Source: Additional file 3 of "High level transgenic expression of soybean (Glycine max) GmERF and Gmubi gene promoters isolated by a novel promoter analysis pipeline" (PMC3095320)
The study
The authors clone promoters from two soybean gene families, place each in front of a green fluorescent protein (gfp) gene, and measure their strength by transient expression in cotyledons (seed leaves) and stable expression in soybean hairy roots.

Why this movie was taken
It compares two candidate target tissues for transient expression tests. Left panel, lima bean (Phaseolus lunatus) cotyledon; right panel, soybean (Glycine max) cotyledon. They were excised from 4-day-old and 2-day-old germinating seedlings, respectively. Plasmid DNA carrying gfp driven by the CaMV35S promoter, a standard plant promoter, was shot into the upper (adaxial) surface on tungsten particles. Green reports GFP made from the introduced DNA. Images come from a dissecting fluorescence microscope (excitation 480 ± 40 nm, emission 510 nm) on an automated collection system, one per hour for 100 h. The bar at the bottom, with a moving green marker, shows time in hours. No scale is given.

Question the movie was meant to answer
How does the GFP signal in each type of cotyledon behave over 100 h, in brightness, number of spots and location?

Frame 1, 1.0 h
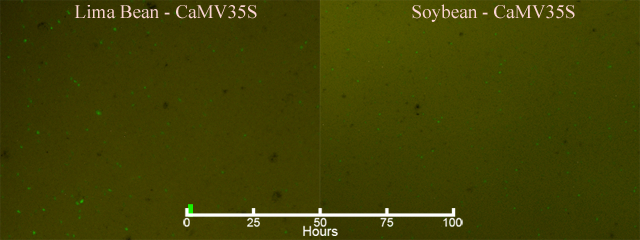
Each bombarded cotyledon is a sheet of living storage tissue in which a few scattered surface cells have received foreign DNA. A tungsten particle has to come to rest in or beside a nucleus without killing the cell. Plasmid then comes off the metal, host RNA polymerase II transcribes gfp from the CaMV35S promoter, and the cytoplasm translates a protein that must fold and mature before it fluoresces. Most of this DNA is never integrated, so expression is usually transient, and a cell's brightness reflects GFP synthesis minus loss. Cotyledons suit this test because germinating seedlings mobilise reserves there, keeping cells metabolically active. The movie asks which species gives the stronger, longer and more countable response.

Expression has already begun in both tissues: isolated cells glow as small points against tissue autofluorescence. Lima bean has the brighter ones, while soybean cells are mostly faint, some barely above background. Since GFP typically needs a few hours to become detectable, the clock probably starts some time after bombardment. The scattered, single-point pattern fits independent particle hits. The dark specks are probably clumped tungsten or damaged spots. One frame cannot separate differences in promoter activity from differences in DNA delivery, tissue age or background.

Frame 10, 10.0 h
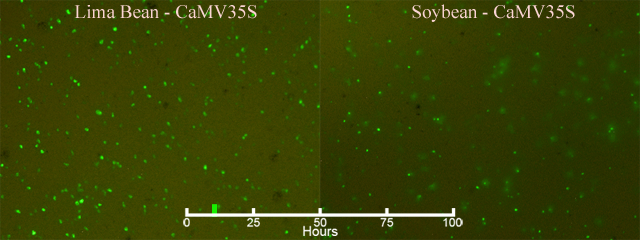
GFP is accumulating faster than it is lost in most cells, and lima bean is pulling ahead. Its cells brighten steeply until about 7 h, while many previously dark cells cross the detection threshold; by 9–10 h the gain is small. Because spots brighten in place and stay compact, the rising count probably reflects slower or weaker expressers becoming visible rather than GFP spreading to neighbours. Continued transcription from unintegrated plasmid, with translation and chromophore maturation, would produce this climb. One lima bean cell breaks the pattern: it peaks at 6 h and loses about two-thirds of its GFP by 10 h, so that cell has probably been damaged.

Soybean cells switch on just as early, but from 3–4 h many of the first ones turn from sharp points into soft halos. Between 6 and 10 h their centres dim by about a quarter while the surrounding glow keeps rising, and the number of resolved points falls from its peak near 6 h. Neighbouring points stay sharp, so defocus is an incomplete explanation: GFP is spreading outward from its source. In young Arabidopsis embryos free GFP can pass between cells through plasmodesmata (PMC8194063); leakage from injured cells, or slow filling of larger or deeper cells, would look similar. Soybean background also falls, so contrast alone overstates GFP gain.

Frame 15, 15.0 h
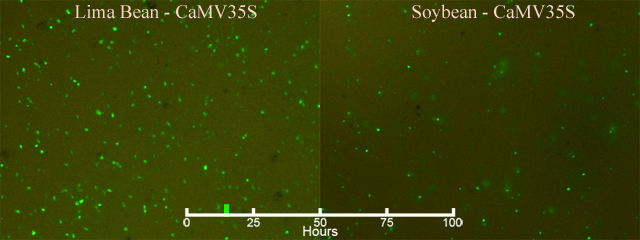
Lima bean cells have passed from net GFP accumulation to a plateau, with a slight decline in many. The typical cell is about 6% dimmer at 15 h than at 10 h, roughly a tenth still gain a fifth or more, and at least one previously dark cell switches on after 10 h. GFP loss therefore now matches or slightly exceeds synthesis in much of the population, while a minority is still building up. Cells that received more usable plasmid, or received it later in the nucleus, may hold out longer, although saturation could hide change in the very brightest.

Soybean changes more and splits in two. Its halo-forming cells, mostly the first to light up, fade quickly: the typical soybean spot loses about 40% in five hours. The centres of isolated halos fade faster than their edges, so the glow becomes flatter and relatively wider, as expected if GFP continues to spread as it disappears. GFP is usually stable, so such loss suggests leakage, cell death or degradation; GFP that leaks into an acidic cell wall would also dim, since most fluorescent proteins are weak below pH 6 (PMC6508812). Meanwhile about a fifth of soybean spots, mostly sharp ones, still brighten, and a few new sharp points appear beside the glows, so synthesis continues in these cells.

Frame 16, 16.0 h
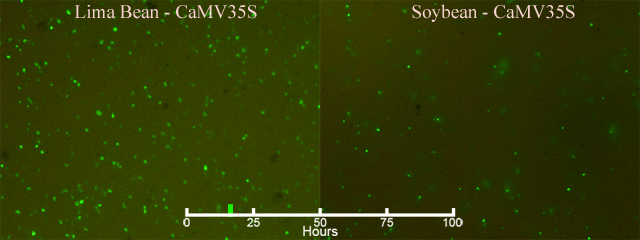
Expressing cells in both cotyledons hold nearly steady over this hour. In lima bean, the same cells remain lit in the same places, and the typical cell changes by only about 3%. The surrounding tissue, which carries no obvious GFP, darkens too, back to about its level at 14 h, so the 15 h view was probably just lit or exposed a little more brightly. This hour therefore says nothing for or against a decline in templates or transcripts; lima bean is still on its plateau.

The persistence of individual cells is more informative: no lima bean cluster drops out, which argues against widespread death of bombarded cells at this stage. In soybean, the sharp points persist, and the remaining diffuse glows show no measurable widening or loss in so short a time. One hour is too brief to tell whether their earlier fading has slowed.

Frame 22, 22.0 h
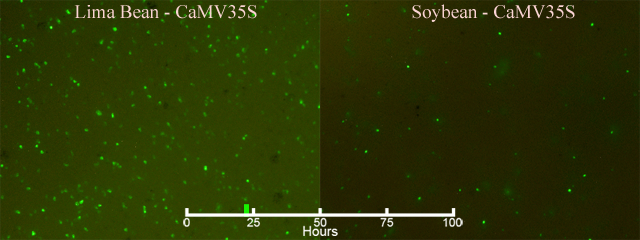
Lima bean cells are still on their plateau: over these six hours synthesis roughly keeps pace with loss, the typical cell falls only about 4%, the brightest are unchanged, and the number detectable stays about the same. A few cells are still gaining. The late starter seen at 15 h about doubles, and a bright cell near the middle adds about a tenth, so their templates are clearly still active. One bright cell instead loses about three-quarters of its GFP within a single hour, between 20 and 21 h. Stable GFP cannot turn over that fast, so this cell has probably ruptured or leaked; its neighbours carry on.

Soybean loses a larger share of its signal, about 30% overall and more in its diffuse glows. In isolated glows the centre fades faster than the edge. Several sharp points, in contrast, brighten by 10–40%, including some that were dark in the first hours, so the promoter has not shut down and the cells that spread GFP are the ones losing it. Toward the edge, one point inside a bright halo fades with the halo while a second, later point beside it persists. Soybean cells also move apart by nearly 1%, so the cotyledon has probably begun to expand. The backgrounds darken as well, which leaves the faintest cells uncertain.

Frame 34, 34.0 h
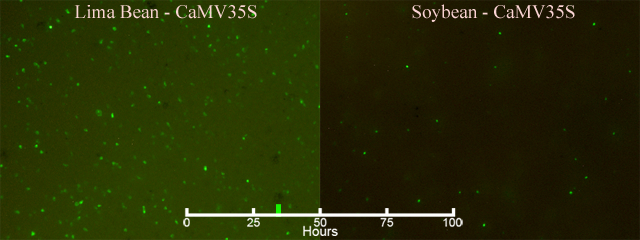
GFP loss now clearly exceeds synthesis in both cotyledons, and in lima bean the plateau has ended. The typical lima bean cell loses about 30% of its signal in these twelve hours, and strong expressers lose about a quarter, so the decline is shared rather than confined to weak cells. That is what stable GFP would do if templates or transcripts ran down in most cells at about the same time. A handful escape: the late starter keeps rising to about 34 h and two other bright cells hold their level, so these three are probably still making GFP. One moderate cell drops to near background between 27 and 29 h, too fast for turnover, and has probably ruptured or died. Tissue autofluorescence falls only slightly.

Soybean's last diffuse glows almost disappear, leaving fewer, mostly dimmer sharp points, though the longest-lived stays as bright as before. The tissue background also darkens. Chlorophyll accumulating in a greening cotyledon could absorb excitation and emitted light, especially from deeper cells, but this movie cannot show that.

Soybean's surviving cells continue to move apart, outward from the upper middle of the field by about 1.6%, whereas lima bean cells barely shift. The soybean cotyledon is probably expanding as its cells take up water and enlarge, although curvature or lifting toward the lens could contribute. Enlargement of this size would dilute GFP only slightly and cannot explain the fading.

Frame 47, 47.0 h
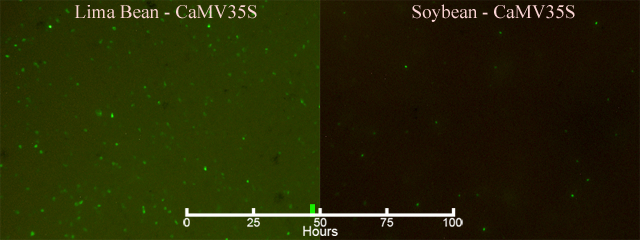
GFP loss keeps outpacing replacement in both cotyledons, and in lima bean it continues at much the same relative rate in strong and weak cells. The typical lima bean cell loses about a third in these thirteen hours and the stronger ones about a quarter; several formerly bright cells are now moderate, while three stay brilliant in place, within a few per cent of their earlier level. Background falls only slightly, so the fading is probably mostly real. This gradual decline, without clusters dropping out together, still fits waning templates or transcripts with slow GFP turnover better than a wave of cell death, and the three steady cells are probably still replacing what they lose.

Soybean retains only a sparse set of sharp points, nearly all dimmer, and no new cells switch on. They keep separating by about 2%, similarly in both directions, as expected if the cotyledon is expanding, although tissue rising toward the lens could look the same. The resulting area increase of about 4% cannot account for the fading. Background loses more green than longer-wavelength light, which would fit greening but could also be camera balance.

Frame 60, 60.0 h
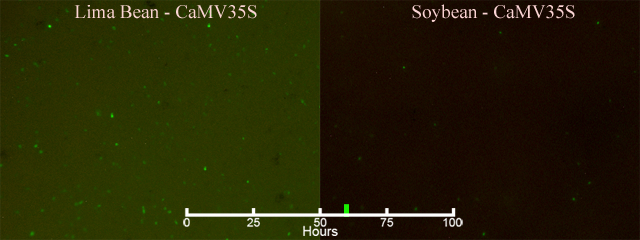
GFP loss now reaches nearly the whole expressing population, including the strongest cells. In lima bean, many moderate expressers fade into the tissue background, and the few that stayed brilliant until 47 h become slightly dimmer in place. The decline is gradual, with no cluster dropping out and no clear new expressers. That still fits a shrinking pool of templates or transcripts, with existing GFP slowly turning over. In other transient assays, RNA silencing of the introduced gene also contributes, as could bleaching by repeated excitation; this movie cannot separate them. Background falls only modestly, so it explains little of the loss.

Soybean's last sharp points weaken markedly, and several approach the detection limit. The survivors again move about 2% farther apart in both directions, much as over the previous 13 h. This steady pace fits continued cotyledon expansion, while lima bean cells remain in register. Dilution by that growth is still too small to explain the fading.

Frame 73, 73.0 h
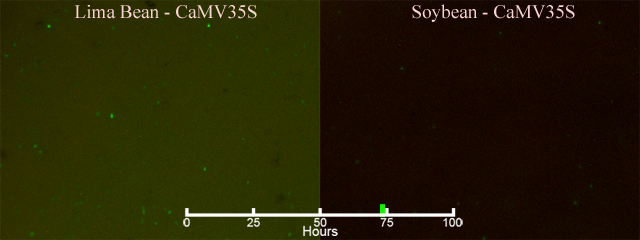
GFP loss continues to outrun replacement, and lima bean is now left with a small residue of strong expressers. The typical detectable cell loses about half its signal in these thirteen hours, and many faint and moderate cells sink into autofluorescence. The few brightest survive in place, most of them dimmer; two of the top three have changed by less than a tenth, and these are cells that were still gaining GFP after 16 h, so how long a cell keeps producing matters as well as how much it made. Most cells fade gradually, as expected if templates or transcripts are running out or being silenced while old GFP turns over. One moderate cell near the centre is an exception: it holds almost level to 66 h, then loses about three-quarters of its signal by 67 h while its brighter neighbour persists. GFP cannot turn over that fast, so the cell has probably ruptured or died, but a single isolated loss does not suggest spreading tissue death.

Soybean's remaining points are faint, and no new cells switch on. The survivors separate by another 2% or so in both directions, so probable cotyledon expansion continues at its earlier pace while GFP fades. This favours loss of transgene expression over general tissue collapse, although tissue rising toward the lens could also produce the separation.

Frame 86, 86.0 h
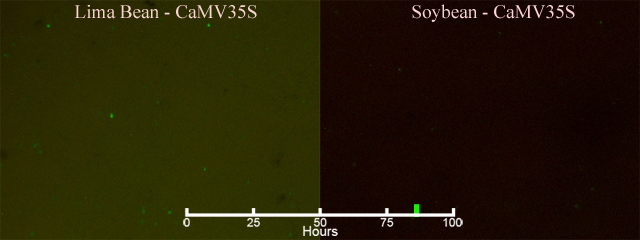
GFP is running down to the last few cells in both cotyledons, with replacement too weak to offset loss. In lima bean, the formerly moderate cells fade step by step over these 13 h, many to the edge of detection. Among the top expressers the decline is uneven: one central cell stays bright, while others clearly dim. Cells under the same illumination therefore keep GFP for different times, probably because they differ in starting dose, surviving template or silencing. Background falls slightly, which exaggerates the loss of the faintest cells, and none drop out as a cluster.

Soybean retains only a handful of barely detectable points, so a cell missing here may still hold some GFP. The traceable survivors separate by roughly another 2% in both directions, while lima bean cells stay in register. Soybean tissue thus probably keeps expanding at its earlier pace, which suggests that it remains alive as transgene expression ends, although lifting toward the lens is still possible.

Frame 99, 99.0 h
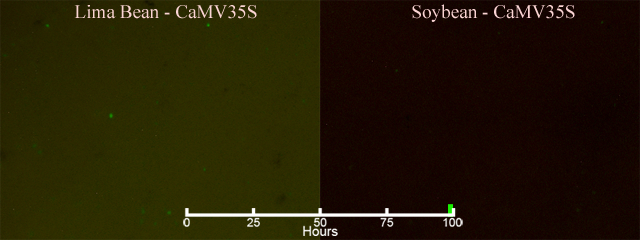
GFP keeps running down in both cotyledons, and much of what is still visible is probably protein made earlier. In lima bean, the long-lived central cell loses about a fifth. The two other leading cells lose about a quarter and two-fifths, and most lesser expressers sink into a slightly darker background, gradually and with no cluster loss. That still fits waning templates, silencing or bleaching, which this movie cannot tell apart; some replacement in the central cell is also possible.

Soybean's last half-dozen traceable cells lose roughly another fifth to two-fifths and are now very faint. They continue to separate by about 2%, and a dark surface speck shifts along with nearby cells, so the tissue itself is moving, probably by expansion, although lifting remains possible.

Over the whole movie, lima bean gives the brighter, more countable and longer response: a rapid rise, a plateau from about 9 to 22 h, then slow cell-by-cell decline in nearly fixed places. Soybean's weaker, partly diffuse signal fades sooner. Because age and DNA delivery may differ, this compares tissue performance, not promoter strength alone.

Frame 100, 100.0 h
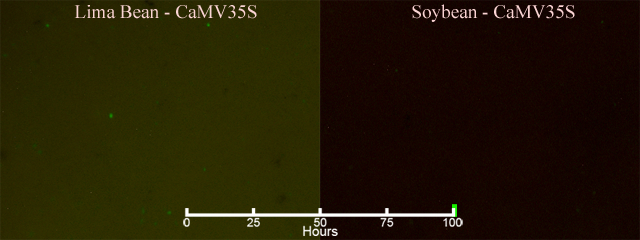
Neither cotyledon changes measurably over this last hour. In lima bean, the long-lived central cell and the few other leading cells stay lit in the same places at about the same brightness, and the faintest cells vary no more than the noise. Soybean's last cells remain very faint, with no new expressers and no growth measurable in so short a time.

This is what a slowly turning-over protein would show. GFP is stable in cells: in cultured human cells, for example, blocking protein synthesis barely changes its fluorescence over hours (PMC545601). An hour's loss would therefore be too small to see even if synthesis had stopped completely. The remaining lima bean cells may hold only old GFP, or may still be making a little from surviving templates. Measuring gfp transcripts, or using a short-lived reporter, would tell these apart.

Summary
Tungsten particles carry plasmid into scattered cotyledon cells, where host enzymes transcribe gfp from CaMV35S and translate the protein. Brightness tracks GFP synthesis minus loss. Some cells already express at 1 h. In lima bean, many more become detectable and brighten steeply until about 7 h, then hold a plateau from about 9 to 22 h. From then on weak and strong cells alike dim gradually in nearly fixed places, the typical cell halving about every 13–22 h, and only a few clear cells remain at 100 h.

Soybean cells switch on as early, and the number of resolved points peaks near 6 h. From 3–4 h many of the first expressers turn into spreading, diffuse glows, which peak near 10 h and mostly vanish by 34 h. A smaller set of sharp points, many of them lit later, keeps brightening to about 15–22 h and then fades; a half-dozen are barely traceable at the end. Soybean cells meanwhile move steadily apart, probably as the cotyledon expands.

Unintegrated templates or transcripts probably run down while existing GFP slowly turns over. Silencing and bleaching remain possible. A few isolated lima bean cells lose most of their GFP within one or two hours (at 20–21, 27–29 and 66–67 h), probably by rupture or death, but no clustered loss suggests spreading cell death.

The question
The movie answers this clearly in relative terms and partly in quantitative ones. Lima bean cells are brighter, more numerous and longer lasting: about 60 detectable points at 1 h rise to over 200 by 7–22 h, then fall to roughly 140 at 47 h, 30 at 73 h and under 10 at 100 h. They stay nearly in place as discrete points. Soybean starts with a similar number, about 45 at 1 h and 150 at 6 h, but falls to about 75 at 16 h, 20 at 47 h and a handful at 73–100 h, with its cells drifting apart. These counts depend on threshold, and saturation, changing background and blurred glows prevent exact GFP amounts. One cotyledon per species, at different ages, cannot establish why they differ.

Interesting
First, in lima bean brightness at 1 h predicts survival poorly, whereas brightness at 10 h predicts it fairly well. The longest-lived cells are those that keep gaining longest: the three brightest at the end were all still rising or level between 22 and 34 h, and one of them switched on only after 10 h. Template survival, late entry of DNA into the nucleus or escape from silencing may differ between cells. I am fairly sure of the pattern, not the cause. Single-cell traces with a short-lived reporter and a silencing suppressor would test it.

Second, soybean's earliest expressers are the ones that become diffuse: their centres dim while the surrounding glow still grows, and isolated glows flatten as they fade. Spread through plasmodesmata, leakage from injured cells, or filling of larger, deeper cells could explain this. The outward redistribution is well supported; the route is not. Confocal stacks with a viability dye and a GFP too large or too anchored to move could distinguish them.

Third, traceable soybean cells separate by about 12–15% between 16 and 100 h, close to 30% in area, against about 2% in lima bean. Expansion is probable, and its cumulative dilution could contribute modestly to fading, but not explain it. Height mapping and cell outlines would separate growth from lifting toward the lens.

